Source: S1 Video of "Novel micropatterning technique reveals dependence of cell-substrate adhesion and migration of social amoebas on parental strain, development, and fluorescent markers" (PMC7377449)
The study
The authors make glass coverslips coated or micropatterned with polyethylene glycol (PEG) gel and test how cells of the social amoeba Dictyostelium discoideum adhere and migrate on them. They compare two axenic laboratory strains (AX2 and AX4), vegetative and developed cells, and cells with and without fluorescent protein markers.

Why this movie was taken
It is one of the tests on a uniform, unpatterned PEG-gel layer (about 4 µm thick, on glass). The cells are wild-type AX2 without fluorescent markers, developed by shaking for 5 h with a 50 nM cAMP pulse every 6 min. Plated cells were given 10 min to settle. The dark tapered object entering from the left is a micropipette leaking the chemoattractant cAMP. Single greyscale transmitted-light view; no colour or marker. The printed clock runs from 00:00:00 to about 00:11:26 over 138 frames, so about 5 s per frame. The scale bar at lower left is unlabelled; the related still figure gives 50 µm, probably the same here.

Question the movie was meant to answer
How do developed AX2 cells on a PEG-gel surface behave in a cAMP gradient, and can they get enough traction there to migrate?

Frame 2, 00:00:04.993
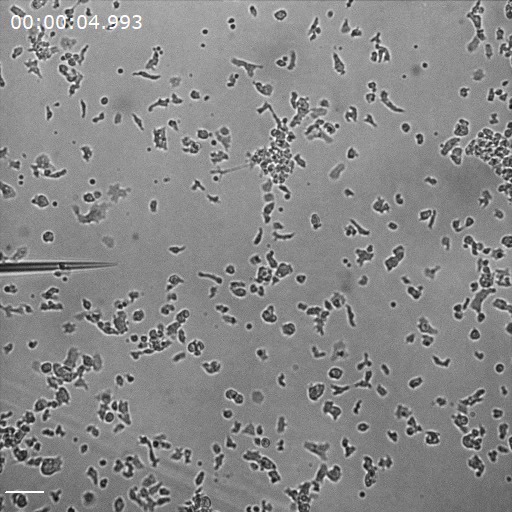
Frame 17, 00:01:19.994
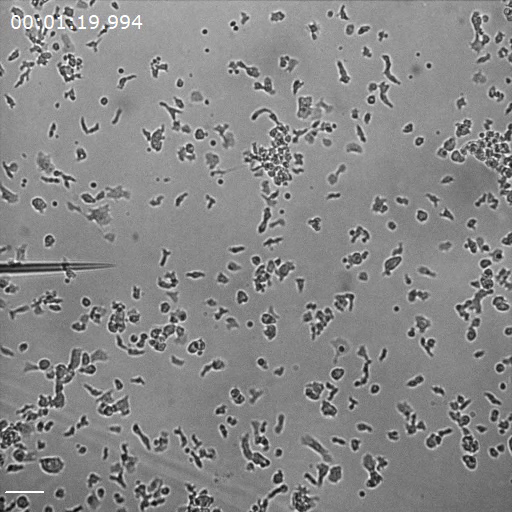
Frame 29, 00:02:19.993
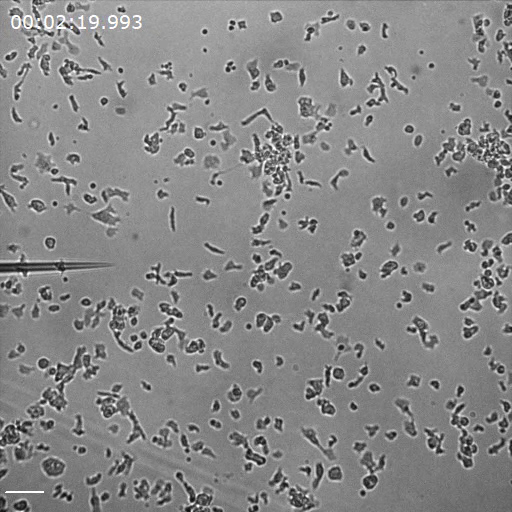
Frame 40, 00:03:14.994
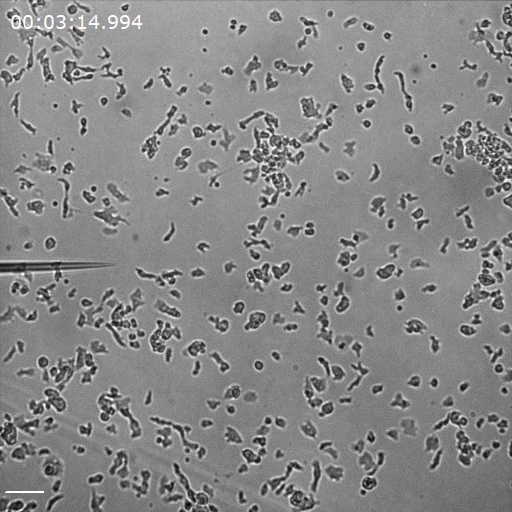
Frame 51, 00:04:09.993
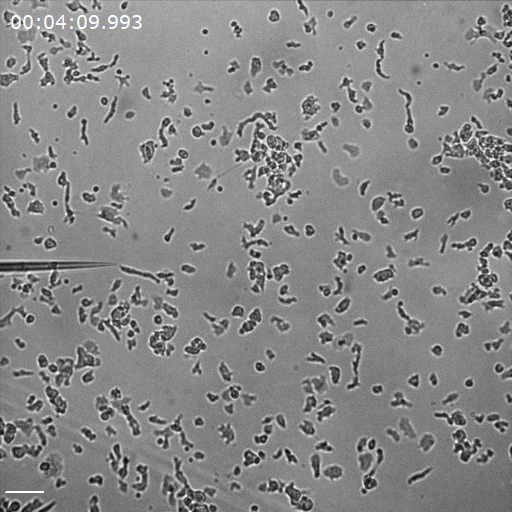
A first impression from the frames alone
Developed cells crawl on nominally non-adhesive PEG at near-normal speed. Frames: isolated elongated cells repeatedly cover 15-20 µm in about a minute (if the bar is 50 µm) and gain on the tip while rounded neighbours and small debris stay put, so drift does not explain it. Established knowledge: PEG is used to block adhesion, and adhesion to glass falls strongly in early development, so poor traction might be expected. Inference: either very little grip is enough for amoeboid crawling, or cells use nonspecific contact or material they deposit on the gel. The last idea predicts that followers do better on paths already travelled.

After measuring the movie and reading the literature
Starved amoebae crawl well on "non-stick" PEG gel
In the one movie of starved AX2 amoebae on a gel meant to stop them sticking, many elongated cells crawl toward the attractant at ordinary speed, and the source paper reports this itself with nearly the same speed.

First, what could not be tested: there is no glass movie of the same cells, no contact or traction imaging, and only one movie of developed AX2 on PEG. So 'near-normal' speed and the way the cells grip are not tested by these pixels.

The observation itself is right. I segmented and tracked the movie. Elongated single cells moved a median of 9.7 µm in a minute (581 windows, 321 tracks), and 48% of windows covered at least 10 µm. Rounded singles moved 3.6 µm and small spots 1.3 µm. The moving subset, 194 of 321 tracks, averaged 16.6 µm/min, matching the first reader's 15-20, though it is chosen for moving. Speeds assume the bar is 50 µm.

Drift cannot explain it. Elongated cells right of the tip went left, those above went down, those below went up and those left went right. Neighbours agreed only weakly in direction (cosine 0.16). The same measure found drift where it exists: developed AX4 cells (S2) are mostly round and clumped and slide together (cosine 0.69), so their raw 6 µm/min is not crawling. A slight tipward mean in spots (0.3 µm/min) is far too small to matter. Vegetative AX2 cells wander at about 5 µm/min and vegetative AX4 hardly move (approximate scale).

This is the paper's own result: AX2 cells gain traction and migrate to the pipette at 14±3 µm/min (N=10), called comparable to glass without a glass number (Fig 2A).

The cause is inferred. Median peak adhesion is lower on PEG (0.5 vs 1.6 nN), not significantly, while work of adhesion is significantly lower. So the cells hold on less, yet enough. But AX4 has 0.3 nN on PEG and does not crawl, so force alone is not a full answer. Earlier work fits weak grip: adhesion falls tenfold in development while cells move normally, and poorly adhesive mutants glide faster. Free swimming, about 3 µm/min, is too slow. Against generality, an earlier group saw no adhesion or migration on a commercial PEG coating.

The idea that deposited material helps followers made a prediction that failed: 9.7 µm/min toward fresh ground and 7.5 toward crossed ground. Crowding and crossings before filming confound this, so deposition is neither supported nor excluded.

Verdict: real, already stated and measured in the source paper. Interest is low.

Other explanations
1. Fluid or stage drift (about 0.02): inward motion from all four sides and nearly still spots oppose it. The method does detect drift in S2. A small drift component is not excluded.
2. Swimming just above the gel (about 0.03): swimmers move about 3 µm/min, below the 9.7 median and 16.6 of movers.
3. Holes, thin spots or exposed glass (about 0.05): movers occur across the field, and S2 uses the same coating recipe, but the gel was not imaged and S2 may be another coverslip. Untested.
4. Pulling on other cells rather than the gel (about 0.05 as whole cause): streams form, but well-separated cells also move.
5. Deposited material rescuing grip (about 0.1 as main cause): predicts faster progress on crossed gel. The result was opposite: 9.7 µm/min toward fresh vs 7.5 toward visited ground (455 vs 294 of 1080 points, 363 tracks; p=0.0005, not corrected for repeated points per track); elongated only 14.2 (n=200) vs 11.2 (n=126); adjusted coefficient -2.0, track-bootstrap 95% CI -3.2 to -0.7. Crowding confounds this and 'fresh' gel may have been crossed before filming, so deposition is not excluded.

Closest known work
Nearest: PMC7377449 (source, opened): same finding, same movie; nothing is left as new in the observation.
PMC3916393 (opened at search hits): developed Dictyostelium move about 10 µm/min on glass, BSA, PLL and a fluorocarbon, but neither adhered nor migrated on a commercial dense PEG coating. Same: speed insensitive to surface. Differs: PEG blocked movement there.
PMC4172474 (opened at hits): adhesion falls at least 10-fold in 6 h of development while cells move with normal speed on glass. Differs: no PEG in the passages read.
PMC3212573 (opened at hits): poorly adhesive mutants glide at 17 µm/min vs about 10; swimmers about 3. Differs: mutants.
PMC10983970 (not opened; title and abstract opening): reduced adhesion formation promotes migration.

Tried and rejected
Drift (registration, small spots, neighbour coherence, four-sector convergence); swimming (published speed); deposited-track rescue (path-reuse test, opposite sign, confounded). A first segmentation run left no output file and was replaced. S3/S4 used the main movie's pixel scale although their bright-threshold bar widths were unclear, so those speeds are approximate; they have no pipette. Tracks break at contacts, so streaming cells are under-sampled, and small spots may include small cells or fragments. The path-reuse test had no positive control for a true follower benefit, though it did recover the expected dependence on previous speed (0.55, CI 0.42-0.65).

